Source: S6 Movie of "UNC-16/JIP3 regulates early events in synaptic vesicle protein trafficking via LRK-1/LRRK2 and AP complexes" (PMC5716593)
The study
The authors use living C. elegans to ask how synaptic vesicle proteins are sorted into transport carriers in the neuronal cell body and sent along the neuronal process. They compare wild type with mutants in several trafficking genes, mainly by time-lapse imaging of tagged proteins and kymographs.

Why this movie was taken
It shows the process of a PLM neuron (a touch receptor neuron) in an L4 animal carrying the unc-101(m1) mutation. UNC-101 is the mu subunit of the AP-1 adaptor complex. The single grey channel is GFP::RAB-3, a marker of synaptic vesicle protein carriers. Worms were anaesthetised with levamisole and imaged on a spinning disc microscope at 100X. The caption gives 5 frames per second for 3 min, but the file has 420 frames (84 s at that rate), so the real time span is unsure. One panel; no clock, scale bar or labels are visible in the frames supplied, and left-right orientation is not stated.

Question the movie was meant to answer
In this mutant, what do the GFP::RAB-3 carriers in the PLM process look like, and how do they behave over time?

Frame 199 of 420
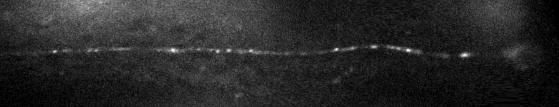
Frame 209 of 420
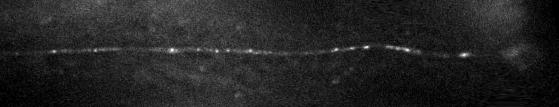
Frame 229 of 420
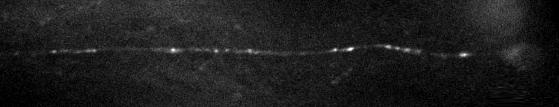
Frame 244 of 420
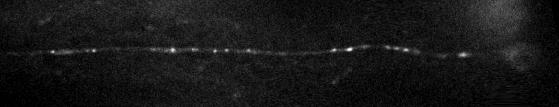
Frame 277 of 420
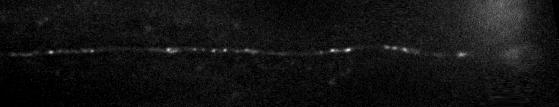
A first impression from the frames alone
Serial pooling: a parked punctum restarts, joins a neighbour, and the joined membrane later moves on to the next. Frames: the punctum leaving the bend merges with the soma-side member of the pair, which brightens and holds. Over about frames 338-373 that member leaves its own site and reaches the outer member, and the pooled spot then stays put as the brightest in the neurite. The second approach looks slower than the first. Inference: the first meeting site is not a permanent trap, because the membrane left it; membranes may stick together and share motors, with larger aggregates moving more slowly. This could help form large RAB-3 clusters along the axon. Fusion, docking and overlap are unresolved.

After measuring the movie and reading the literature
A bright carrier hops between already occupied stops
In one worm touch neuron, a bright package of synaptic vesicle membrane made three stop-and-go runs between spots that already held signal, and at both spots it later left, some signal stayed behind, so the spots had not simply joined and moved on together.

First, what could not be tested. Whether the spots fuse, dock or merely overlap, and whether membrane is exchanged, needs two colours or photobleaching. Intensity addition was tried but is not decisive, because references disagree by up to about half. Recurrence came out against a general rule.

The first reader saw a parked GFP::RAB-3 spot restart, join a neighbour, and the joined membrane later move on. Both movements are real. The wholesale joint departure is not supported.

After correcting drift, one bright carrier makes three outward runs. It enters near x=419 at frame 27, pauses at 410 and parks at 392 from about frame 51. Near frame 185 it leaves, moves about 37 px at ~1 px/frame and stops at 354, which brightens 1.6-2.3-fold. From about frame 338 it creeps, then runs, to 338, arriving near frame 373.

The reader said a spot left at the vacated site would refute the idea. Signal stays at 2 of 2 vacated sites. At 354 a stationary peak is visible while the carrier is at 345-348, and to the end; local contrast is 101 against -19 +/- 19 at empty positions, and 167 at 392. The remainder at 354 is 0.74-1.16 of its pre-arrival level. Against a wholly unchanged carrier, 392 ended at 0.56-0.73 of its early level, and two of four references show a loss at 354. Some material may therefore have left with it.

Moving brightness was 0.40, 0.50 and 0.39-0.59 in the three runs, so no growing pool is shown. The third run was slower without being brighter; three runs of one particle allow no size rule.

All three main parks lay on stationary signal. By chance that has probability 0.012 to 0.076, depending on tolerance, judged after the fact. In the unc-101 motor neuron movie S7, 2 of 2 tested stops were empty before and nearly empty after; in unc-16 S2 the vacated site emptied; in wild-type S3 the receiving line did not clearly brighten on arrival. Hopping recurs in 3 of 5 movies, including wild type; the full pattern in 0 of 5. It is no mark of AP-1 loss.

The passages read in the paper do not discuss encounters, and its Methods exclude overlaps. The nearest opened paper, PMC3103415, already reports shared pause sites for presynaptic vesicles; microtubule-end pausing in C. elegans (PMC7873188) could explain occupied and empty stops alike. What remains is one clean example of a known behaviour.

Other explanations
1. Whole joined mass moves on (first reader): ~4%. For: brightening on arrival. Against: stationary signal left at 2 of 2 vacated sites.
2. Partial exchange, or a different vesicle of similar size leaves: ~20%. For: intensity losses at 392 and, with two references, at 354; the spot broadens on leaving 354. Against: nothing decisive; not testable with one colour.
3. Larger size slows the third run: ~5%. For: mean ~0.4 vs ~1.0 and ~1.4 px/frame. Against: intensity about the same; speed rises within the run; a much longer carrier crosses most of the field. n = 3 runs.
4. Stops at occupied sites by chance: ~20%, overlapping with the best account, which does not need attraction to residents. Stationary peaks cover 23%, 29% or 42% of the stretch at tolerances of 1.5, 2 or 3 px, giving 0.012, 0.025 or 0.076 for three stops. Post hoc, one particle, and S7's empty stops speak for it.
5. Drift, focus or display artefact: under 3% for the motion; larger for the intensities.

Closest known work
Nearest opened: PMC3103415 (Bury & Sabo 2011; passages). Synaptic vesicle protein and active zone transport vesicles share pause sites, pause repeatedly there, and pause more when the other type is present. Same: pausing at occupied sites and leaving. Differs: two vesicle classes, cultured axons, statistics. Left as new: only one living-worm example in which a carrier is followed through three occupied stops with signal left at the two it vacated.
PMC6823667 (review; passages): stationary cargo and actin-rich regions stall moving cargo, citing Sood et al. 2018, which was not found or opened.
PMC7873188 (passages): C. elegans synaptic vesicle precursors pause mostly at microtubule ends; would also explain the empty stops in S7.
PMC10527734 (review; passages): precursor vesicles travel as aggregates; lists Klassen 2010 and Wu 2013, not opened.
PMC10645962 (passages): cargo traffic jams and collective movement.

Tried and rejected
- My earlier wording that the pattern repeats in 3 of 5 movies: narrowed after a check, since only hopping repeats.
- Intensity conservation across the pair: reference disagreement and fading too large.
- Automatic path for hop 3: jumped to the resident at 338; peak list from a check used.
- Gaussian fit of the difference at 338: displaced to 335, not used.
- Speeds in um/s: pixel size and frame rate unknown.
- Photobleaching and two-colour tests: impossible on this file.

